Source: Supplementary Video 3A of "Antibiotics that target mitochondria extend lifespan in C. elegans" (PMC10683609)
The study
The authors keep age-synchronised adult wild-type (N2) worms on agar plates with FUdR (which stops laid eggs from hatching) and heat-killed OP50 bacteria, add compounds that act on mitochondria or metabolism, and measure lifespan, body movement, pharyngeal pumping, lipofuscin and ATP.

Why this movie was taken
It belongs to a set comparing untreated controls, doxycycline plus azithromycin (1 µM each), vitamin C alone (250 µM), and all three together, 19 days from the young adult stage. The text does not say clearly which group this file shows: it is probably the control, possibly vitamin C alone. A single worm is filmed on a solid plate with an EVOS imaging system, in one panel. It is a transmitted-light view with no fluorescent marker, so the colours report nothing. Scale bar 200 µm. The frame interval is not stated and no clock is printed.

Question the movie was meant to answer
At this age, does the worm show body movement or pharyngeal pumping, and if so how much?

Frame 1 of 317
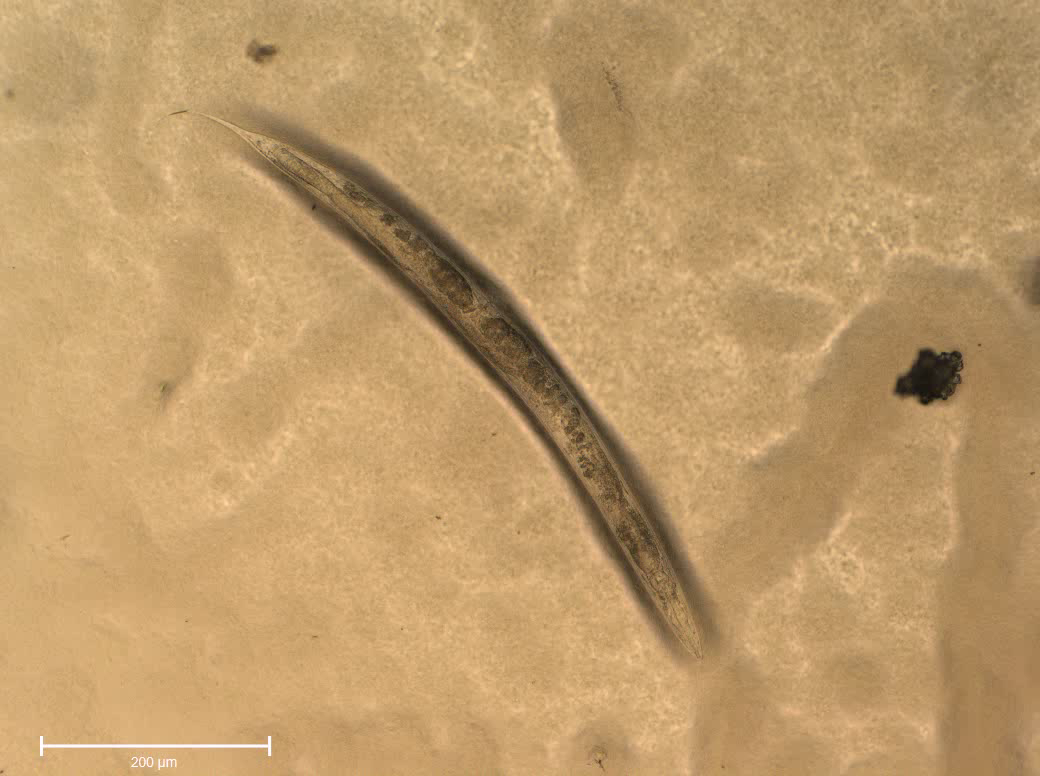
This is an old adult *C. elegans* hermaphrodite, and the movie asks whether two of its muscle systems still work. Along the body, motor neurons drive dorsal and ventral wall muscles in alternation, sending bends from end to end that push the worm over the agar. In the head, the pharynx, a muscular pump with its own nervous system, draws in and grinds bacteria. Both need ATP and intact neuromuscular signalling, and both are known to decline with age, which is why they serve to compare treatments acting on mitochondria.

Here the worm lies in one shallow arc instead of the S-shaped wave of a crawling animal, which suggests little propulsive bending, though a single frame cannot show whether it is paralysed, resting or dead. The tail is the long, whip-like point. The opposite, blunter end is the head: the pharynx can be followed from the mouth through a narrow isthmus to a rounded terminal bulb, where the grinder sits. Dark, granular masses lie on the convex side, broken by a gap near mid-body where a fine slit, probably the vulva, reaches the body edge. They are probably the contents of the reproductive tract, with the paler gut beside them. Without a stain, darkness cannot be equated with lipofuscin. The body outline is still smooth and taut, with no obvious rupture or collapse. The coming frames must reveal any bending, head twitching or pumping.

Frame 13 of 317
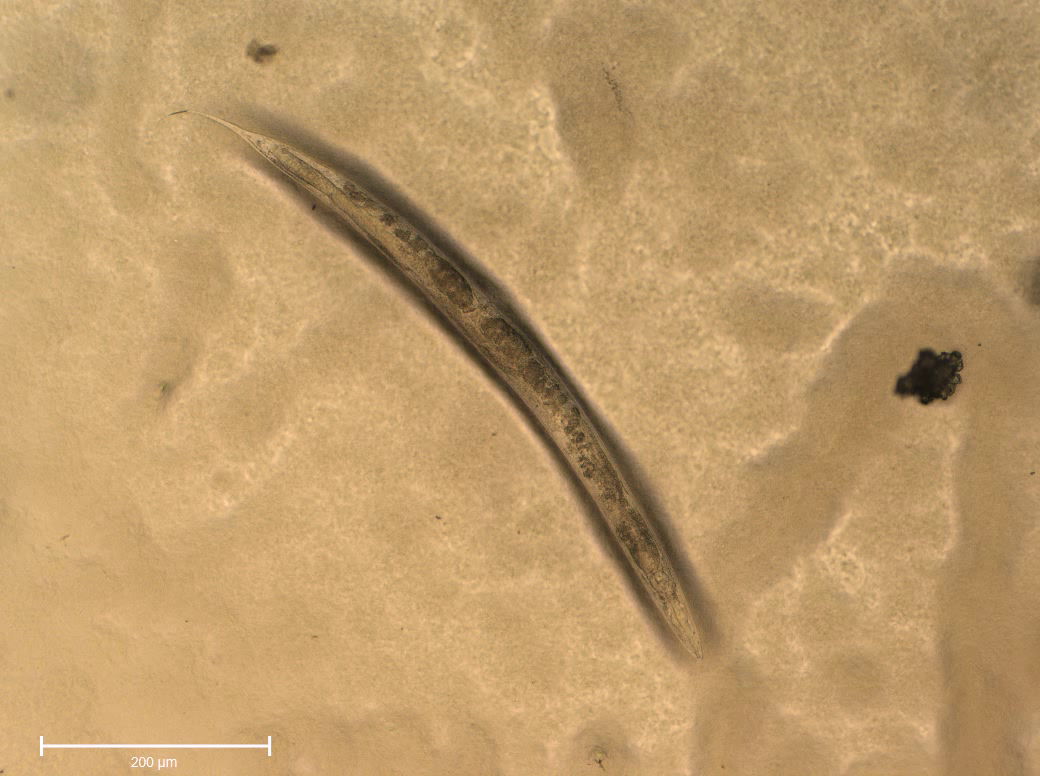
The worm's body-wall muscles produce no visible bend over these twelve frame steps. The arc, the tail whip and the head tip keep their positions, and the granular masses inside do not slide or compress, as they would if muscle were shortening along one side or the gut contents were being moved.

This means no propulsive wave is running, but it does not yet separate rest from paralysis or death. The frame interval is unknown, and at ordinary video rate the stretch would last less than a second, shorter than many pauses of an old worm. Holding a curve is no proof of active tone either, since the pressurised body and cuticle, and adhesion to the agar, could keep it passively.

The pharynx does not pump in this stretch: its terminal bulb is in view and neither the bulb nor the grinder region shifts. A healthy pump at full rate works a few times per second, so this short stretch could still fall between slower pumps.

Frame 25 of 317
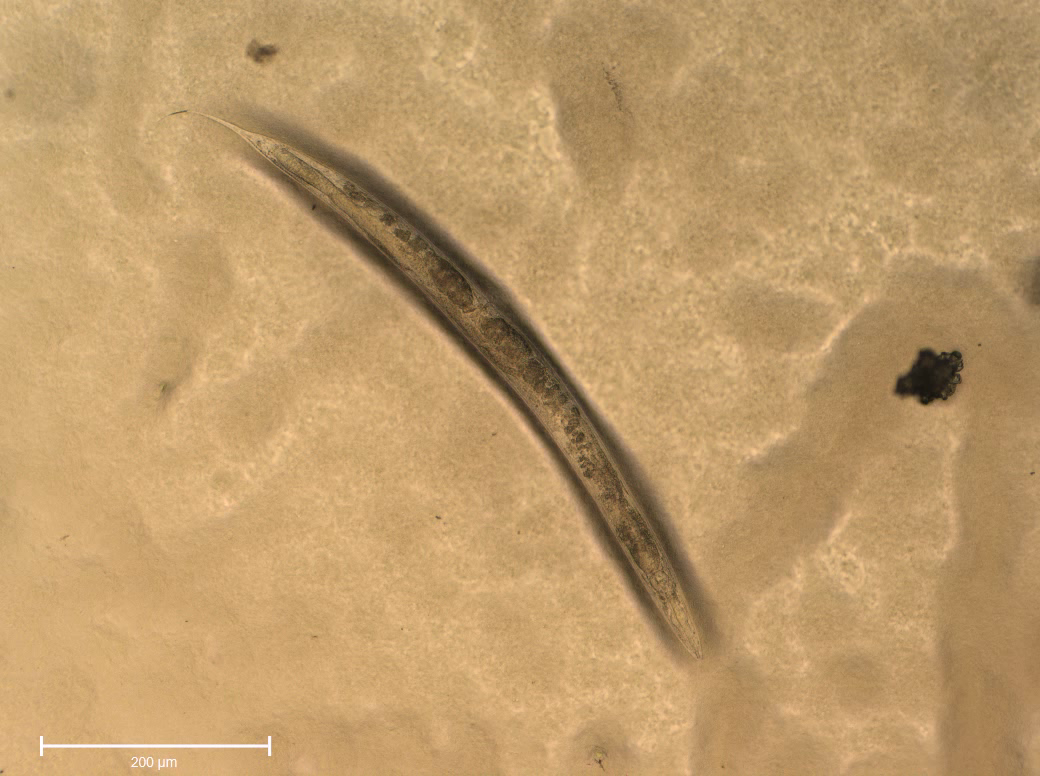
The worm stays still: its body-wall muscles produce no visible bend, shortening or head swing, and the granular contents on both sides of the mid-body gap keep their positions. Because the body is a pressurised tube, even a weak local contraction should nudge these contents or shift the thin tail, so the result extends the absence of detectable locomotor output from the first frames.

The cause could lie upstream, in motor neurons that are silent during a pause, or in the muscle itself, through age-related loss of contractile structure or energy supply. Unprompted stillness cannot tell these apart, nor exclude death, since no touch is given to test for a response. The defecation cycle does not help either: in young, feeding worms its body contractions come roughly every 45 seconds, probably longer than this stretch.

The pharynx stays quiet as well, with no grinder stroke in the terminal bulb.

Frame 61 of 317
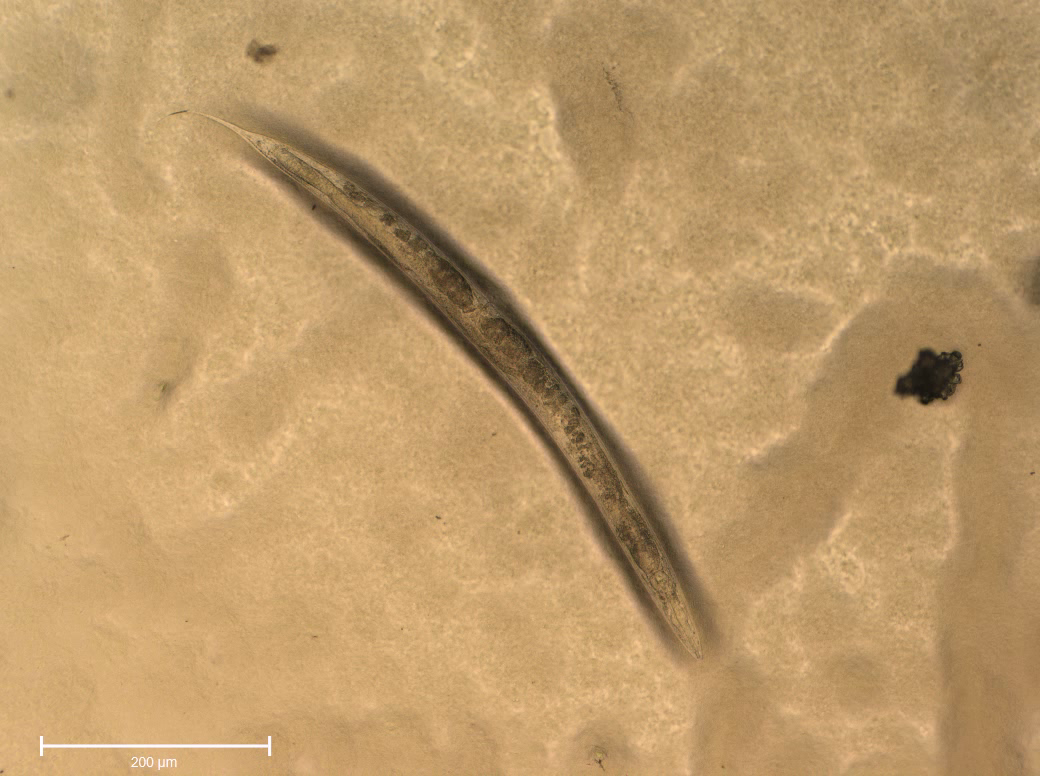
The worm again produces no detectable movement: over these 36 frame steps the body arc, the tail whip, the head tip and the granular masses either side of the mid-body gap all hold their places, and the worm's body changes no more than the bare agar beside it.

The still head adds something. Head and neck muscles have their own motor neurons, and in other ageing studies many worms that no longer crawl can still swing the head or tail, often only when touched. Here neither end moves, so there is no sign of that partial decline, in which the ends outlast the body wave. With no touch given, this worm could still be resting, severely impaired or dead.

The pharynx shows no pump either: the corpus, isthmus and terminal bulb all hold still. That would suit its age, since wild-type pumping is reported to fall to about 10 pumps per minute by day 12 and to almost nothing after day 14 (PMC5356515).

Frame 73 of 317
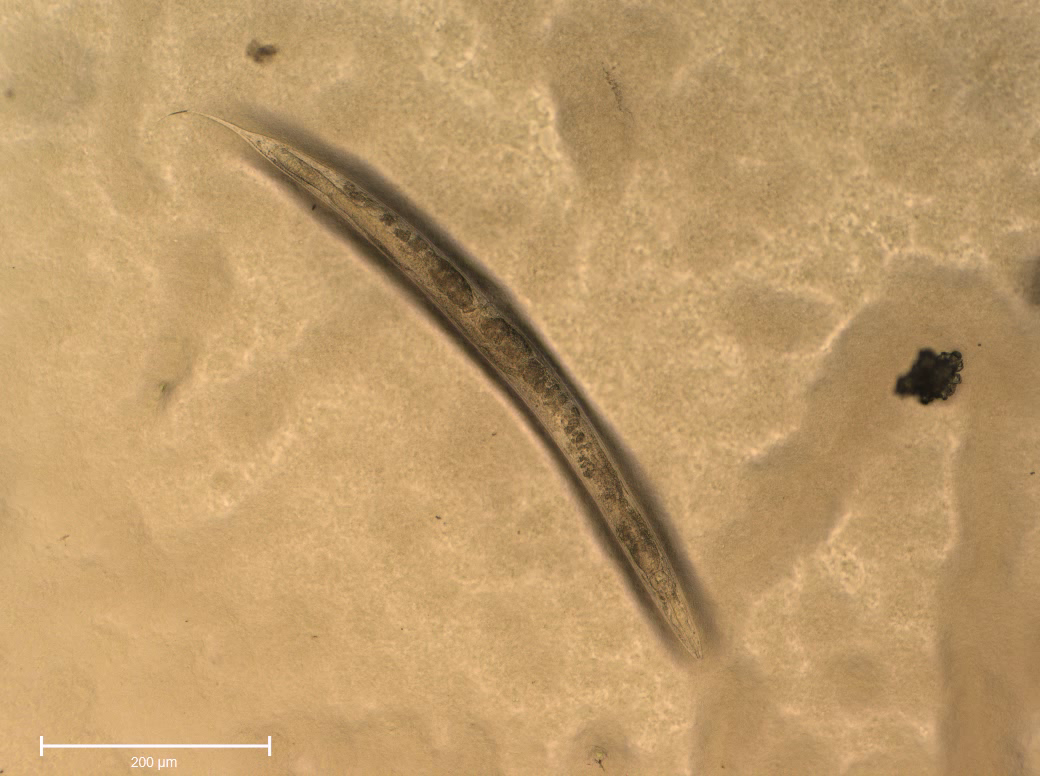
The worm's locomotor system remains silent: its body-wall muscles produce no bend, head swing or tail flick, and no brief twitch that starts and relaxes within these twelve frame steps. The granular contents also stay fixed, so there is no sign of the gut or uterus being squeezed. The worm varies no more than the bare agar, and the terminal bulb of the pharynx makes no grinder stroke.

One further clue is body size. Against the scale bar the worm measures roughly 0.7 mm along its arc, whereas well-fed adult *C. elegans* usually exceed 1 mm. Old worms are known to shrink, but that is a weak explanation here, because worms that still crawl in other movies of this study measure about the same, 0.65 to 0.7 mm, against the same kind of bar. More likely the whole set is small, perhaps from the heat-killed diet, or the scale bar is miscalibrated. Size alone says nothing about whether the worm is alive.

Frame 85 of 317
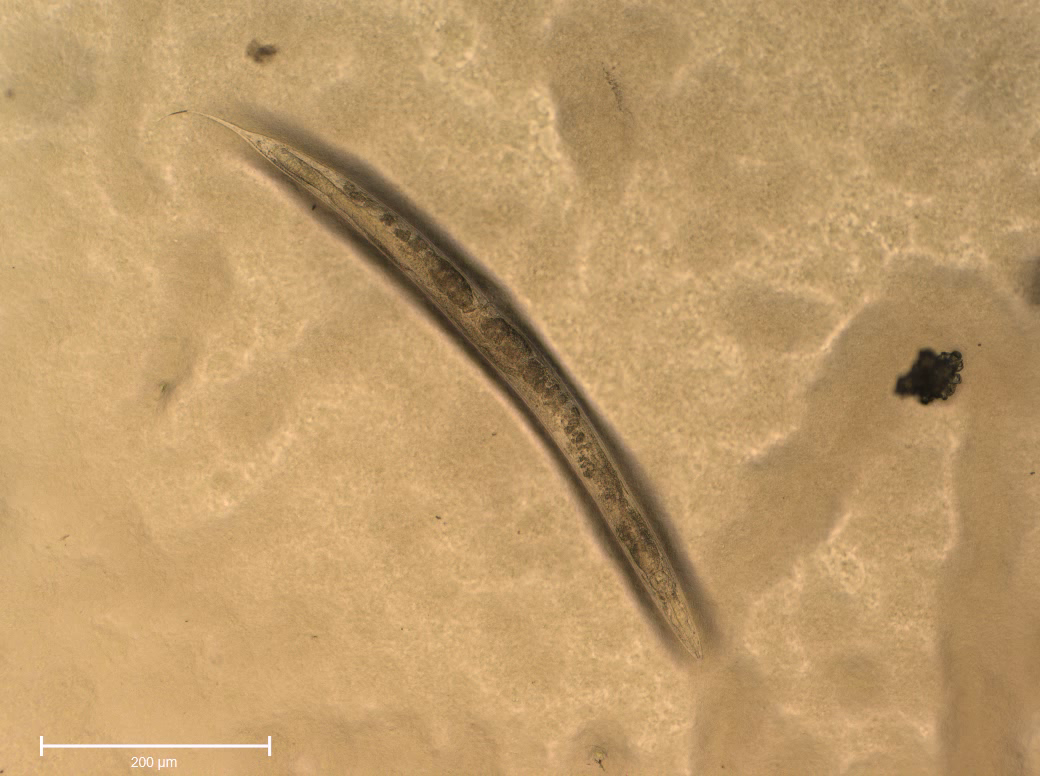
The worm's motor systems show no change: the body-wall muscles produce no bend, head swing or tail flick, and the granular contents on both sides of the mid-body gap keep their arrangement. The worm varies no more than the agar around it, so this interval lengthens the stillness without revealing its cause.

The intact outline and sharply bounded internal masses show no advancing tissue breakdown. That argues weakly against long-established death, since decaying worms usually lose internal structure, but a recently dead worm could look the same.

The pharynx again makes no visible pump. Young feeding worms pump a few times per second, and old ones far more slowly, so a short stretch of unknown duration could fall between the pumps of an old worm, although not between those of a young, feeding one unless the frames span a fraction of a second. Pumping can also stop when a worm is not feeding, so its absence would not by itself mean that pharyngeal muscle has failed.

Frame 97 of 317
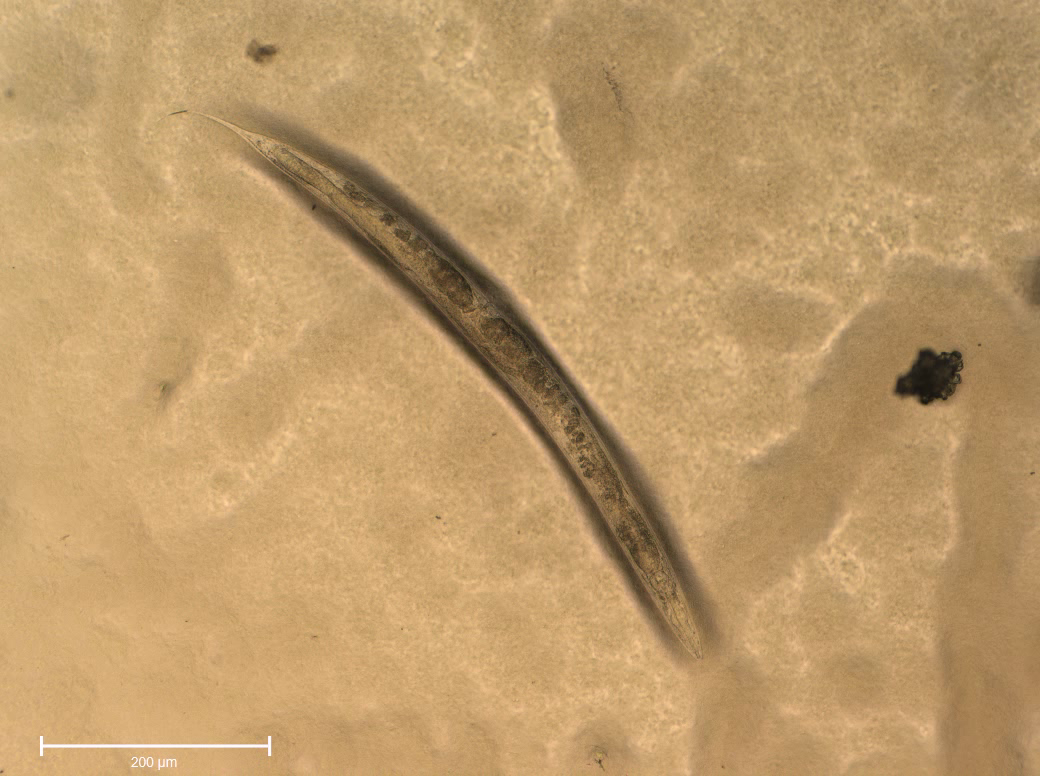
The worm's body-wall muscles again generate no detectable movement: the arc, both ends and the granular contents beside the mid-body gap stay put through these twelve frame steps, with no brief twitch in between. The worm varies no more than bare agar, so the small residual variation is not muscle activity. This adds to the stillness without separating rest, paralysis and death, and the pharynx still makes no pump.

The surface around the worm may hold a trace of earlier behaviour. Smoother lanes cross the granular layer, probably bacteria on agar, and one begins near the head. Crawling worms are known to leave tracks in a lawn, and those in this study's other movies do, so this could be an old path, but the lane looks wider than the body and could equally be uneven spreading or a mark from handling. It does not lengthen here, so it says nothing about present motor function.

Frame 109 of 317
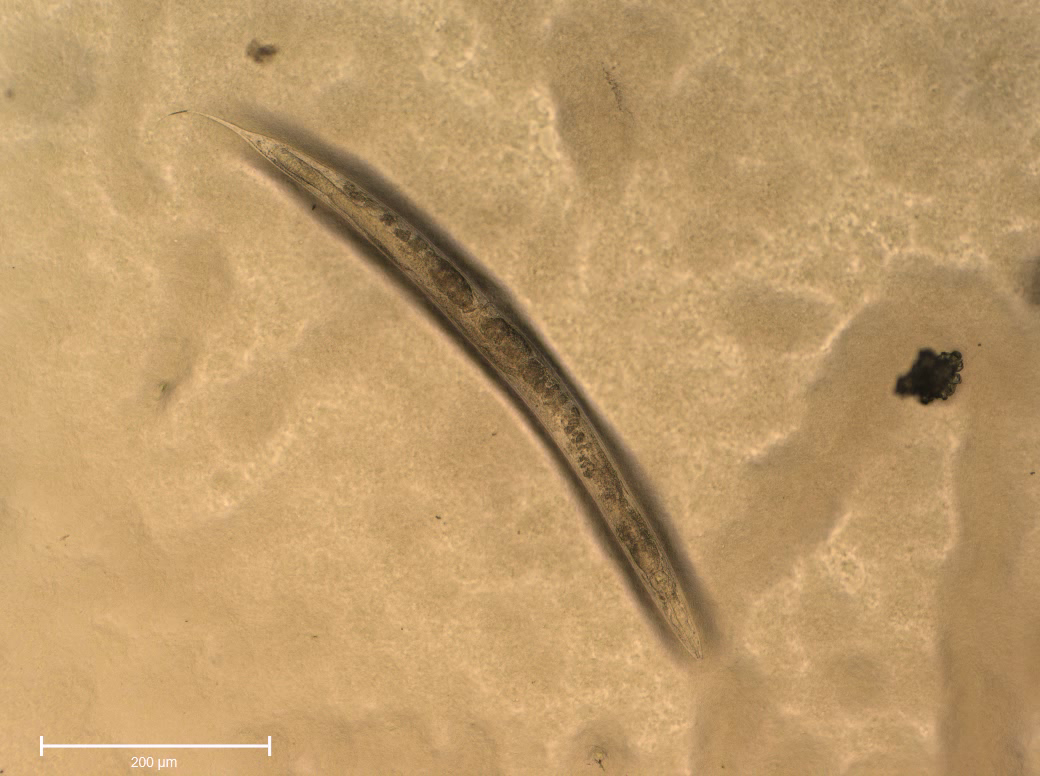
The worm remains motionless: neither the body-wall muscles nor the head or tail produce a bend or twitch, even for a single frame, so the stillness simply lengthens and its cause stays open. The pharynx makes no pump.

The fixed contents beside the mid-body gap add one point about a third muscle system. The dark masses are largest next to the gap and become smaller away from it in both directions. They lie on the convex side, the same side as the probable vulval slit, while a paler granular tube, the intestine, runs past them on the other side. This fits the two-armed reproductive tract meeting at the vulva. The largest are probably unfertilised oocytes that have swollen in the uterus: such masses form in all aged wild-type hermaphrodites and can fill the mid-body (PMC5998035). None shifts toward the gap or is expelled, so vulval and uterine muscles show no visible output either. That is weak evidence of failure, since egg laying is intermittent even in young worms and normally ends well before this age. The darkest material just behind the pharynx is more likely anterior gut.

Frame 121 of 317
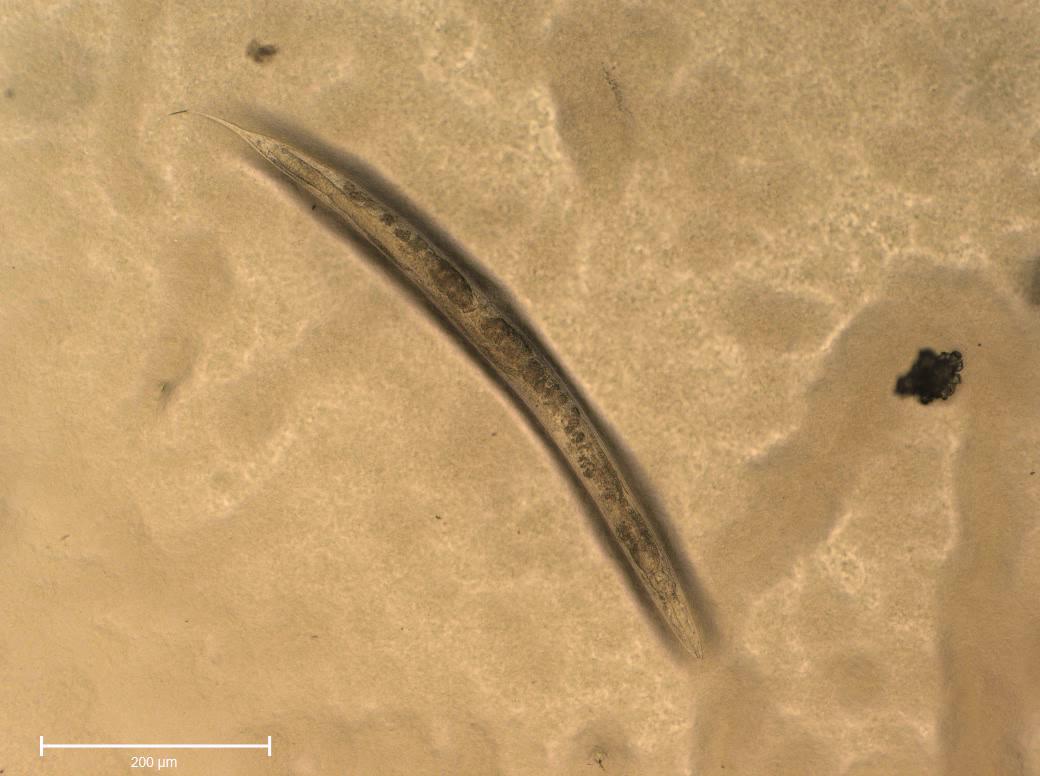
The worm still shows no motor output: its body-wall muscles bend neither the trunk nor either end, and the granular masses beside the mid-body gap hold their places, with no twitch that comes and goes. The worm changes no more than the bare agar, so even the residual flicker does not point to muscle activity.

The interval therefore lengthens the quiet period without showing whether motor neurons are silent, the muscles cannot respond, or the worm is dead. More than a third of the movie has now passed without a visible body movement, which makes a normally active worm less likely, but with no known frame interval this cannot be turned into a movement rate. The pharynx has not pumped either, since its terminal bulb has kept its place and internal pattern throughout.

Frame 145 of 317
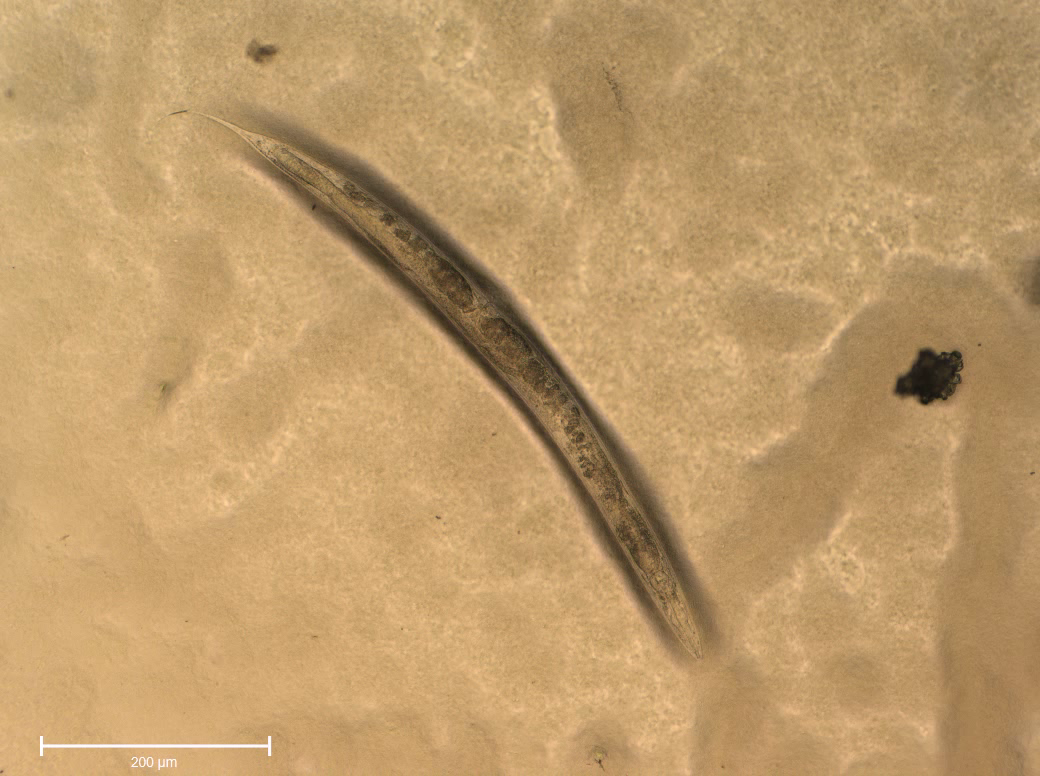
The worm's body-wall muscles stay mechanically silent through these 24 frame steps: the trunk keeps its arc, both ends keep their places, and the granular masses either side of the mid-body gap neither slide nor bunch up. Nearly half the movie has now passed without a bend or twitch, but the cause of the stillness remains open.

The constant body length adds one point. In other work, dying *C. elegans* often pass through a wave of body-wall muscle contraction, a kind of rigor mortis, with falling ATP and rising calcium, which shortens the worm before it relaxes. In worms dying of old age the shortening is smaller than in young ones killed by stress, and some do not show it (PMC5863043). This worm shows no such shortening, so it is not visibly entering that contraction now. Because the time span here is unknown, a dying worm or one already past it cannot be excluded. The pharynx again makes no pump.

